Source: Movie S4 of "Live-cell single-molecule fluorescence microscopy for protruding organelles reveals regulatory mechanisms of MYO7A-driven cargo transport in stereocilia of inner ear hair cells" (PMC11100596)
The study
The authors use a dual-view light-sheet microscope (diSPIM) to image single fluorescently labelled myosin molecules in stereocilia, the F-actin protrusions on the apical surface of hair cells, in cultured mouse vestibular sensory epithelia.

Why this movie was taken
It is the untreated condition for a MYO7A fragment (motor and neck, no native tail; HaloTag-MYO7A-HMM-FKBP) that can be dimerised by adding the ligand AP20187. Here no AP20187 was added. A P2 vestibular hair cell expresses the construct, sparsely labelled with 0.3 nM JFX554 HaloTag ligand. Single panel, one greyscale channel, shown with signal dark on a light background. Single plane at 37°C, one frame per 1 s (100 ms exposure), clock 0 to 179 s. Scale bar 5 µm.

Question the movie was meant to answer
How do individual labelled molecules in the stereocilia behave over time without the dimerising ligand?

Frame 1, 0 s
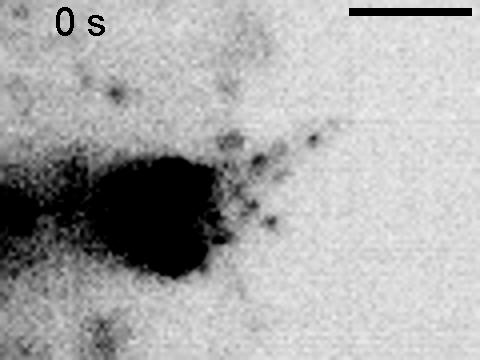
The system is a young vestibular hair cell whose apical surface carries stereocilia, protrusions packed with parallel actin filaments with their fast-growing (barbed) ends at the tips. MYO7A is a motor that walks toward barbed ends, so a working motor could climb from the cell body toward the tips. In mature hair cells, native MYO7A is proposed to act with the tip-link machinery that tensions mechanotransduction channels (PMC7190839).

The construct, taken here to be MYO7A-HMM, keeps the motor and neck but lacks the native tail, which supplies both autoinhibition and cargo binding, and FKBP can pair two copies only if AP20187 is added. Without it, the fragments should be mostly monomers. A single motor has no partner head to hold on while it steps, so I would expect brief binding and release, or diffusion, rather than long runs. The file has no caption, and the study's unfused-HaloTag control has no marked molecules either, so fleeting spots alone could not prove that the label is on a motor; evidence of binding would be spots that stay put.

At the start, the soma holds a large pool of labelled protein, saturating the display even at sparse labelling. The bundle projects from its apical end, and a few discrete puncta lie along it, one about 4 µm out, so some has already entered the stereocilia. Each may be one molecule or several, and faint, blurred signal may be mobile or out-of-focus molecules. One frame cannot show whether any is bound or moving.

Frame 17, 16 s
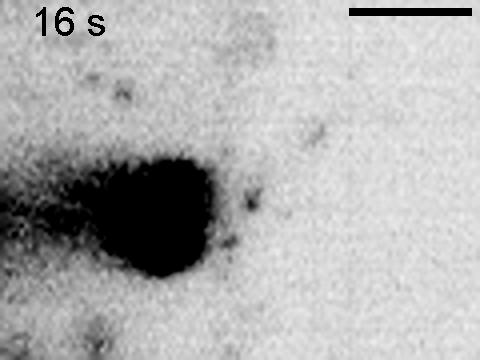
Two sites in the stereocilia have held labelled MYO7A fragments almost from the first frame, while most other fragments turn over within a second. One, about 1.5 µm from the soma, is occupied in every frame to 16 s; the other, about 4 µm out, is strong until 13 s and fainter by now. Each stays within roughly 0.1 to 0.2 µm, far less wandering than a free protein would show, so both imply binding to something fixed in the stereocilium, perhaps actin, or repeated visits to one small trap. A single head could pause this way, but known MYO7A stepping is only about 10 nm/s (PMC12125552), so a few slow steps might go unseen.

Around them, puncta near the base appear in a new arrangement in almost every frame, and a second spot near the 4 µm site lasts only from 10 to 11 s. A pair of spots outside this cell stays nearly in place, so drift cannot explain the reshuffling. This suits molecules that diffuse, with or without brief grips on actin; leaving the focal plane, blinking or bleaching could also make spots vanish.

The soma pool remains saturated, so it could supply replacements. No steady climb is visible.

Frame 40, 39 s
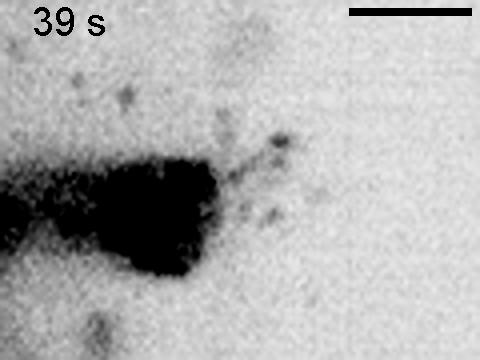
The two early holds of MYO7A fragments come to an end, leaving mostly mobile molecules in the stereocilia. The site about 1.5 µm from the soma stays bright and fixed until 19 s, weakens at 20 s and is then empty, as release or bleaching of a held molecule would look. The site about 4 µm out is occupied in every frame from 18 to 31 s, lies at most about a quarter of a micrometre nearer the soma by the end, and is lost for good after 33 s. No fragment passes beyond it on its own line, so it probably lies at or near the tip of one shorter stereocilium. A half-minute stay is long for one head, so repeated rebinding, several molecules, or a dead motor stuck on actin are all possible. The slight shift is toward the soma, opposite to a climb.

Other fragments line up along thin shafts, as expected for molecules confined to actin-filled protrusions. Several puncta fall roughly in a row at 31 s, and at 39 s a narrow streak runs about 2 µm to a compact spot on a neighbouring stereocilium. The streak probably comes from several molecules, or from molecules diffusing along the shaft during the exposure.

Near the base, the remaining puncta rearrange from frame to frame.

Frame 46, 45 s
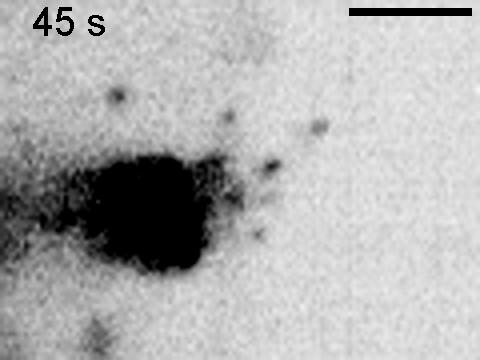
The MYO7A fragments are probably diffusing along the stereocilia, with brief pauses that make them visible as spots. In one row, signal lies farther out in each frame from 39 to 42 s, about 1.3 µm in total, while the spot outside the cell barely moves. This resembles a climb, but roughly 0.4 µm/s is far faster than the 8 to 40 nm/s reported for dimerised MYO7 motors (about 11 nm/s for human MYO7A; PMC12125552), and a second spot even farther out at 40 s leaves identities uncertain.

At 43 s that row holds only a faint streak about 2 µm long, as expected if molecules explore the shaft within one exposure, though several molecules could also produce it. A distal spot returns to the end of this row at 44 s, close to the one at 40 s, and at 45 s one lies on the line of its neighbour, so visits to the outer shafts recur without lasting.

Near the base, two compact spots at 42 s are gone a second later. Such short stays suit a weak single-head grip on actin, but a molecule that never binds could look the same.

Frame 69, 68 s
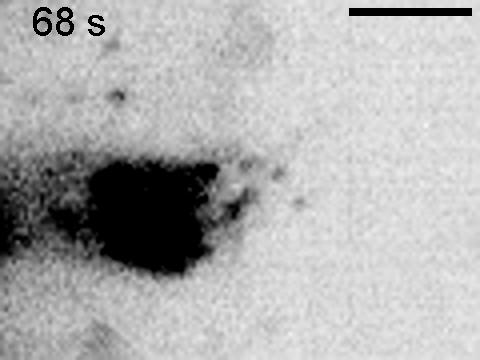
The MYO7A fragments reach the far ends of the stereocilia in a burst of visits, but do not stay there. At 46 and 47 s, dark puncta fill about 3 µm of neighbouring shafts, the densest occupancy so far, and within two seconds most have left. Over the same period the longest stereocilium is visited roughly 6 to 7 µm from the soma at 46, 48, 50, 51 and 54 s. From 50 to 52 s the signal there shifts about 0.6 µm toward the soma, against the direction of a barbed-end motor, so diffusion or exchange is likelier than walking.

At 49 s a faint streak about 4 µm long runs along a shaft, with one dark spot near its base. A free protein of this size would probably spread only a micrometre or two in a 100 ms exposure, so several mobile molecules are likelier than one.

Strong spots at 60 and 64 s lie on different lines, so they are probably two visitors to neighbouring stereocilia. By 68 s the distal shafts are nearly empty, while spots nearer the soma probably occupy several stereocilia. The saturated part of the soma pool is somewhat smaller than at the start, probably through bleaching, but it is still large. Processive motors might be expected to accumulate at barbed ends; none do here.

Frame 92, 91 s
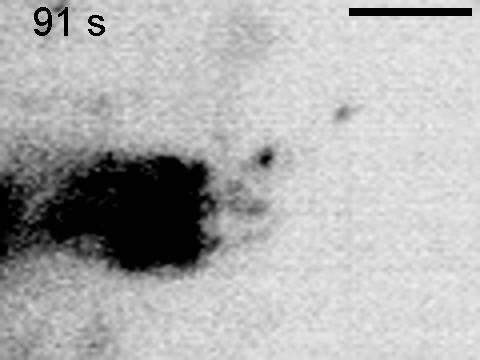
The MYO7A fragments still reach the far end of the longest stereocilium only as brief visits. At 72 s signal forms a faint streak a few micrometres long, ending in a weak spot, consistent with molecules moving along the shaft. Distal spots appear at 76, 83 and 91 s within about 0.6 µm of each other, with none at 80 or 87 s. Returning to one place suggests the same region, probably near a tip, receives successive molecules, though blinking or focus changes could hide a single one.

The fastest change comes at 83 to 84 s: the distal spot disappears and a dark streak nearly 2 µm long, with its densest part about 2 µm nearer the soma, occupies the same line a second later. If these are the same molecule, it moved inward far faster than known MYO7A stepping; diffusion or a second molecule explains it better. By 87 s the distal shafts are empty. At 91 s a stronger spot also sits about 2.5 µm from the soma, perhaps a pausing molecule; no climb links it to the distal one.

The distal visits lie roughly 5.5 to 6.5 µm from the soma, well beyond the 4 µm site of the first half-minute, so the bundle contains stereocilia of different lengths.

The long-lived spot outside the cell fades at 80 s and is gone by 84 s, possibly bleached, although it may carry several dyes.

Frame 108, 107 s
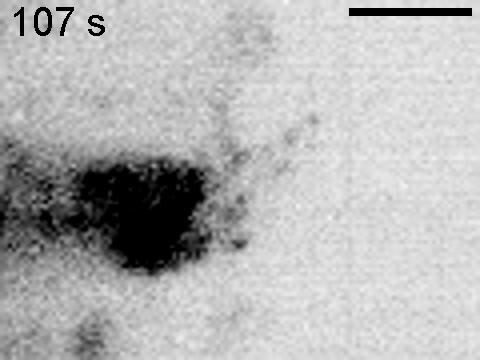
The MYO7A fragments keep moving along several stereocilia, with brief pauses at various points along the shafts. A strong compact spot sits nearly 4 µm from the soma at 94 s, a faint one slightly farther out at 96 s, and one about 5 µm out at 99 s. That order could suggest a climb, but about 0.25 µm/s is still too fast for stepping at known MYO7A speeds, so diffusion with pauses or successive visitors is likelier.

Spots at 100, 104 and 107 s nearly coincide, separated by frames in which the signal lies elsewhere. They sit at the far end of a stereocilium shorter than the one reached at 91 s, so molecules seem to return to a probable tip region without remaining there. Repeated visits by diffusing molecules that can go no farther would produce this, as could a weak local binding site.

At 102 s, streaks roughly 3 to 4 µm long extend from both edges of the bundle base, so at least two stereocilia receive molecules at once. Nearer the soma, signal appears about 1.3 µm out at 104 s and is still close to that place at 107 s, a possible new hold.

The soma pool looks smaller at 107 s; bleaching or focus could explain this, and one frame cannot show depletion.

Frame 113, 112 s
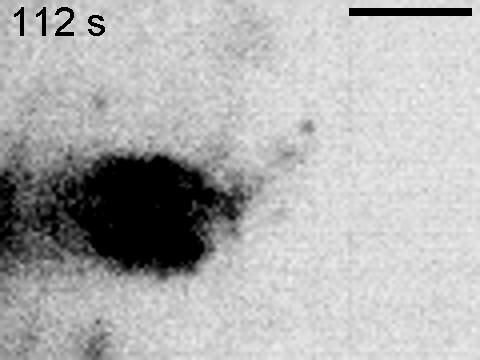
MYO7A fragments now hold at two sites at once, one far out on a stereocilium and one near the base, while other molecules keep moving. A spot about 4.5 µm from the soma stays within roughly 0.2 µm from 108 to 112 s, nearly vanishing only at 109 s. About 1.3 µm from the soma, signal persists in every frame within about 0.1 µm, continuing from 104 s. Free diffusion would carry a molecule away from either place, so both imply attachment to actin, confinement, or rapid rebinding. The distal stay is much shorter than the half-minute one at the start of the movie. Known MYO7A stepping is slow enough that a few steps could go undetected. The dip at 109 s could be blinking, a focus change or one molecule replacing another. The 107 s spot lay about 0.4 µm farther out, so any link gives no outward movement.

Other puncta near the base change arrangement every second. The contrast may mean that local conditions, such as crowding or rebinding, prolong some visits, or that a minority of molecules is bound while most are mobile.

The soma pool is large again, and its outline fluctuates from second to second, so the smaller pool at 107 s was not depletion.

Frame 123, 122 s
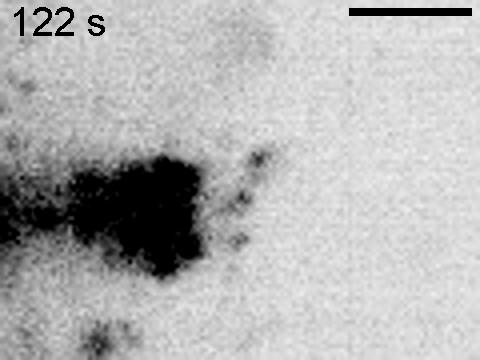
The distal hold seen at 108 to 112 s has ended, and MYO7A fragments again make only short visits to the outer stereocilia. The site is empty at 114 s and occupied at 115 s by what may be two molecules on adjacent shafts. It is empty again at 117 s, then spots appear within about half a micrometre of it at 119 and 120 s. Recurrence at one place suggests local binding or rebinding, although blinking or focal shifts could mimic turnover. The 119 and 120 s spots lie about 0.7 µm apart, far too much for a second of known MYO7A stepping, so diffusion or exchange is likelier.

The hold near the base behaves differently. Signal about 1.3 µm from the soma remains close to one position through this interval and forms the middle of three spots at 122 s. Almost twenty seconds at one place means attachment or steady rebinding there; no outward progress accompanies it.

By 122 s the distal shafts are clear, and the three spots 1 to 3 µm from the soma probably mark several stereocilia. No distal accumulation develops.

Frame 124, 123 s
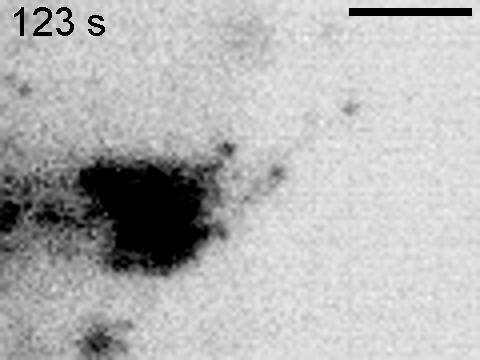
The MYO7A fragments redistribute along the stereocilia within a single second, as expected for molecules that diffuse between short pauses. Of the three spots seen 1 to 3 µm from the soma at 122 s, the outer and lower ones are gone, and the long-held middle one leaves at most faint signal within about 0.2 µm. A patch of signal outside the cell barely moves, so drift is not the cause.

A compact spot now lies about 7 µm from the soma, more than 4 µm from any spot at 122 s and close to the end of the longest stereocilium, where earlier visits also stopped. Known MYO7A stepping could not cover that in a second; rapid diffusion, entry into focus or recovery from a dark dye state could explain it. A faint streak and a spot nearer the soma fall on the same line, so they probably share one long stereocilium.

The soma pool's outline also shifts, within its usual fluctuation.

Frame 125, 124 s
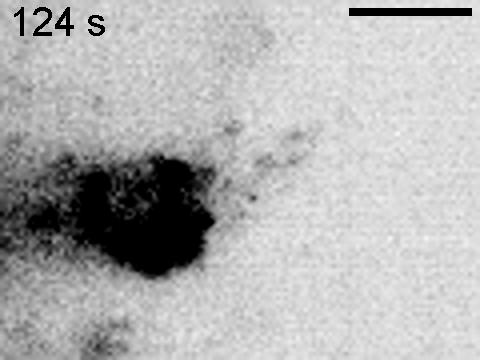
The MYO7A fragments now occupy at least two neighbouring stereocilia. Four spots 2 to 4.5 µm from the soma fall into two roughly parallel rows about 0.6 to 0.8 µm apart, as expected for molecules confined to adjacent actin cores. One row follows the line seen at 123 s and the other probably marks a second shaft. At 1 to 2 µm spacing along the bundle, spots on adjacent shafts can easily be mistaken for one moving molecule.

The molecule about 7 µm out is gone after at most a second or so, which fits diffusion, although focus or dye blinking could do the same. Near the base, a strong spot now lies about 0.4 µm farther out than the site held until 122 s. That shift is far more than a second of known MYO7A stepping, so a different molecule or a short diffusive hop is likelier than a climb. The more distal spots have no close counterpart in the previous second.

Part of the soma pool drops below display saturation, leaving a paler gap in its upper half. Such a quick change suggests mobile construct or focus flicker near the display limit rather than depletion, since the rest remains saturated.

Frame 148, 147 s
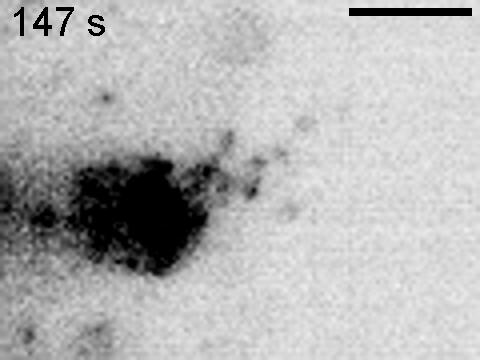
The MYO7A fragments keep entering several stereocilia and exchanging along them, still without collecting at the far ends. At 132 s three spots lie across the bundle at a similar distance from the soma, probably on neighbouring shafts. At 139 s short streaks fan out from the soma edge, probably mobile molecules in the basal parts of several stereocilia.

Two strong, compact spots at 136 s imply fragments held still through the exposure, or several close together, but neither is in place at 139 s. Farther out, a spot at about 5 µm at 139 s is followed by spots about half a micrometre beyond it at 141 and 143 s, which nearly coincide. By 147 s the outermost clear spot is about a micrometre nearer the soma. Whether one molecule or successive visitors, this lacks the sustained outward progress of a processive motor.

About 2 µm from the soma, signal is present in every frame from 133 to 147 s, but it wanders over a few tenths of a micrometre, inward as well as outward. That looks more like a loosely confined molecule or successive visitors than one rigidly bound motor.

The gap in the soma pool closes by 128 s, so it was not lasting depletion.

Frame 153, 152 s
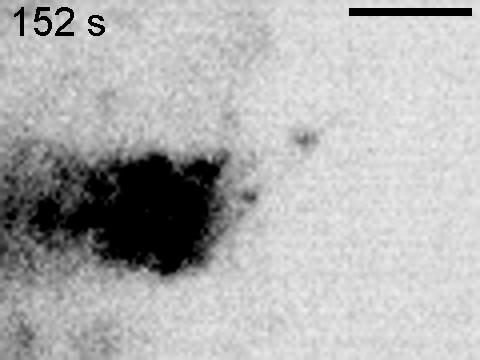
The MYO7A fragments continue to move back and forth along separate stereocilia, as expected for single heads that bind actin briefly and then diffuse. A streak ending in a compact spot at 149 s is followed at 150 s by a spot about 2 µm farther out on the same line, with a thin trail of signal behind it. That is far beyond known MYO7A stepping in one second, so fast diffusion along the shaft, or a second molecule, is likelier.

By 152 s the outer spot is closer to the soma and about half a micrometre off that line, so it probably marks a molecule on a neighbouring stereocilium, though bundle movement could contribute.

About 1.5 µm from the soma, one site is occupied at 148, 150 and 152 s, faintly at 149 s, but not clearly at 151 s. Rebinding or successive visitors would explain this, as could one held molecule that blinks. The outer shafts still show no accumulation.

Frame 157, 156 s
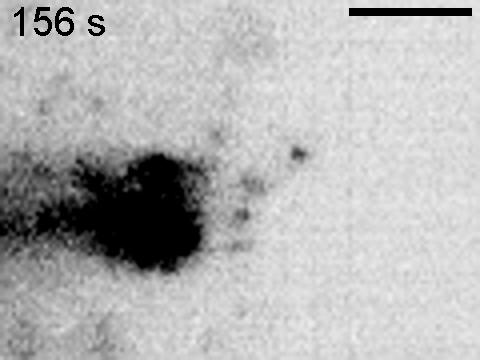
The MYO7A fragments alternate between moving along the stereocilia and brief stops, with little outward progress. Streaks about 2 µm long fill the outer shaft at 153 and 154 s. At 155 s a short, lumpy streak remains, and by 156 s there is one compact spot about 4 µm from the soma, close to the streak's inner part. A mobile molecule binding actin would explain this, as could several leaving while one stays. The spot is slightly nearer the soma than the one at 152 s, so no climb links them.

Holding times differ among molecules. Of two strong spots nearer the base at 155 s, the inner is still within about 0.2 µm a second later, probably one bound fragment, while the other leaves only faint signal, fitting release, though blinking or focus could contribute.

Three signals spread across the bundle at 156 s suggest several stereocilia are occupied at once. The soma's distal upper edge pales, resembling earlier fluctuations rather than depletion.

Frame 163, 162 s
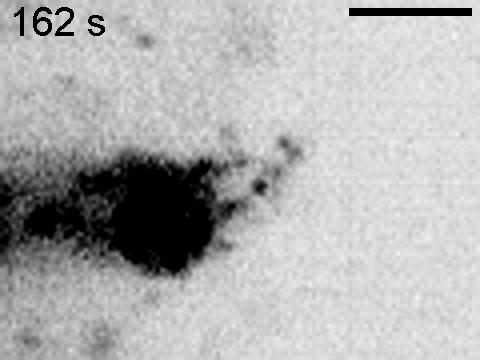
MYO7A fragments are again held at two sites, one far out and one near the base, as in the first seconds of the movie. About 4 µm from the soma, signal stays within roughly 0.2 to 0.3 µm in every frame from 156 to 162 s, so free escape did not empty it. This outlasts the 108 to 112 s hold but not the half-minute one at the start, and it lies about 0.8 µm closer to the soma than that one, apparently on the same line, so it is probably along the shaft rather than at its tip. A second site about 2 µm from the soma is also occupied in each frame from 157 to 162 s, within about 0.1 µm.

Single heads can pause on actin, but several seconds at one place may also mean repeated rebinding or exchange of molecules. Slow stepping of about 10 nm/s would move a molecule less than 0.1 µm in this time and could go unseen. The stronger, lumpy distal cluster at 160 s suggests more than one molecule. At 162 s a second spot lies about 0.6 µm to the side, across the shaft axis, probably on a neighbouring stereocilium.

Other fragments remain mobile: a streak over 2 µm long at 158 s gives way to a row of puncta at 159 s, and briefer visits appear on other shafts at 158, 160 and 161 s. The soma outline only fluctuates.

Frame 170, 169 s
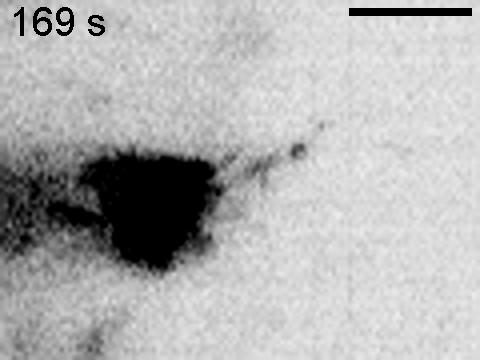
The distal stereocilium site that has held MYO7A fragments since 156 s remains occupied through this interval, within about 0.3 µm, while most molecules around it keep moving. Its signal is elongated at 164 s, hazy at 166 s, double at 167 s and compact at 168 and 169 s. That changing form favours repeated rebinding or exchange of several molecules over one rigidly bound motor, perhaps where accessible actin or crowding slows escape, although a mobile molecule passing a bound one would look similar.

A second site opens almost 2 µm farther out: a faint streak at 166 s, then spots at 167 and 168 s within about 0.2 µm. At 169 s a weak spot lies roughly 0.5 µm nearer the soma, so if it is the same molecule it moved away from the presumed barbed end. If both sites share a shaft, the longer hold was not at its tip.

The hold about 2 µm from the soma lasts until 167 s and is gone at 168 s, after more than ten seconds within about 0.1 µm. Release, bleaching or a focus change could end it. Other puncta near the base at 167 s vanish at the same moment, which makes a shared focus change worth considering.

The soma pool pales in patches at 164 s but is dense again by 169 s, so supply persists.

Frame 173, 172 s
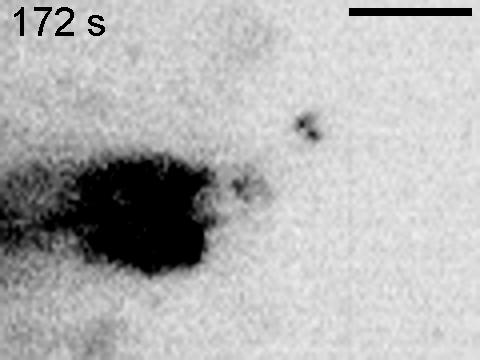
The long visit that MYO7A fragments made to one distal stereocilium site from 156 s has ended. At 170 s the nearest spot is weaker and about 0.4 µm farther out; at 171 s only faint haze remains there. Release followed by diffusion would explain this, but a held molecule that bleached or blinked, or a focus shift, would look the same, and the outer shafts look almost empty at once. The ending therefore does not tell firm attachment from repeated rebinding.

At 172 s two compact spots appear about 1 µm beyond that site, roughly 0.6 µm apart and lying across the shaft direction, so they probably mark molecules pausing on neighbouring stereocilia. Arriving within a second from near-empty shafts is too fast for known MYO7A stepping and suggests diffusion or entry into focus.

Elsewhere in the bundle, a strong spot about 2 µm from the soma at 170 s is gone by 171 s, so short stays continue beside the longer ones. The soma pool pales patchily at 170 and 171 s but is dense again by 172 s.

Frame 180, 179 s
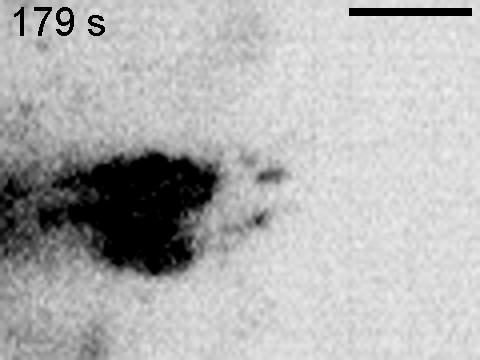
The MYO7A fragments end the movie still entering several stereocilia, pausing briefly and leaving, without collecting at the far ends. The two molecules seen on the distal shafts at 172 s are gone a second later, and only a faint spot lies about 4 to 4.5 µm out at 176 s, well to the side of the former long-lived site, so probably on another stereocilium. Nearer the soma, at least four puncta spread across the bundle at 177 s give way to a two-lobed signal at 178 s, then to short streaks on two lines almost 2 µm apart. Such rapid turnover fits molecules that diffuse with at most a weak grip on actin, although focus changes and blinking may contribute.

The saturated part of the soma pool is about a third smaller than at the start, probably through bleaching, and still fluctuates from second to second. It remains large, so lack of supply alone does not explain the nearly empty distal shafts. Over three minutes no sustained climb is visible; whether pairing two motors would produce one requires the AP20187-treated cells.

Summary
A vestibular hair cell holds a large soma pool of labelled protein, taken to be MYO7A-HMM, which probably supplies the stereocilia throughout. The fragments have a motor and neck but no native tail, and without AP20187 most should be single-headed. They enter several stereocilia of different lengths, move along them and mostly appear as compact spots for one frame only.

Two populations are visible. Most molecules are mobile: about 87% of spots beyond the basal bundle have no counterpart within 0.2 µm in neighbouring frames. Streaks 2 to 4 µm long (43, 49, 102, 153 s) suggest movement along shafts. Far-end visits, as at 46 to 54, 83, 91 and 123 s, are short. Apparent outward shifts, as at 39 to 42 s, are too fast for MYO7A stepping, about 11 nm/s for a dimerised human motor (PMC12125552), and some shifts run inward.

A minority of sites stay occupied. One about 4 µm out holds signal from 0 to 33 s, the longest distal hold, probably near the tip of a shorter stereocilium. Others are distal at 108 to 112 s (dip at 109 s) and 156 to 169 s, and near the base at 0 to 19, 104 to 123 and 155 to 167 s. None shows clear outward progress. The saturated soma area falls by about a third, probably through bleaching.

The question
Partly. Most labelled molecules visit the stereocilia for a second or less, and none shows a sustained climb or lasting build-up at the tips. A few sites stay occupied for 5 to 33 s, which implies binding, trapping or repeated rebinding. This fits single heads that rarely hold on and do not walk, but freely diffusing protein would also give the brief spots. At one frame per second molecules cannot be followed reliably, bleaching, blinking and focus also end visits, and slow steps during holds could be missed.

The construct's identity also matters. The files do not all follow the caption order, and at least one other 1 s movie without circles exists, in which puncta persist far more. The brief spots here also match the study's description of unfused HaloTag. This movie might therefore be that diffusion control, and conclusions specific to MYO7A should wait for the identity to be confirmed and for comparison with AP20187-treated cells.

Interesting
1. One site at the end of a shorter stereocilium stays occupied for half a minute, and another site on apparently the same line from 156 to 169 s, while neighbours turn over. A stuck motor, rebinding, or a local trap are possible. Confidence: high for occupancy, low for cause. Test: an actin-binding-deficient motor and HaloTag alone in the same preparation, two-colour sparse labelling, and a tip marker.

2. Distal and basal holds overlap twice and end close together (19 and 33 s; 167 and 169 s). This could be chance, or a shared change such as bundle movement through the focal plane. Confidence: low. Test: volumetric imaging with a co-imaged actin marker, and statistics across many cells.

3. Streaks 2 to 4 µm long appear within single 100 ms exposures. They could mean fast diffusion along shafts, or several molecules at once. Confidence: moderate that molecules are mobile, low on number. Test: millisecond imaging at lower labelling, with HaloTag alone as a diffusion control.

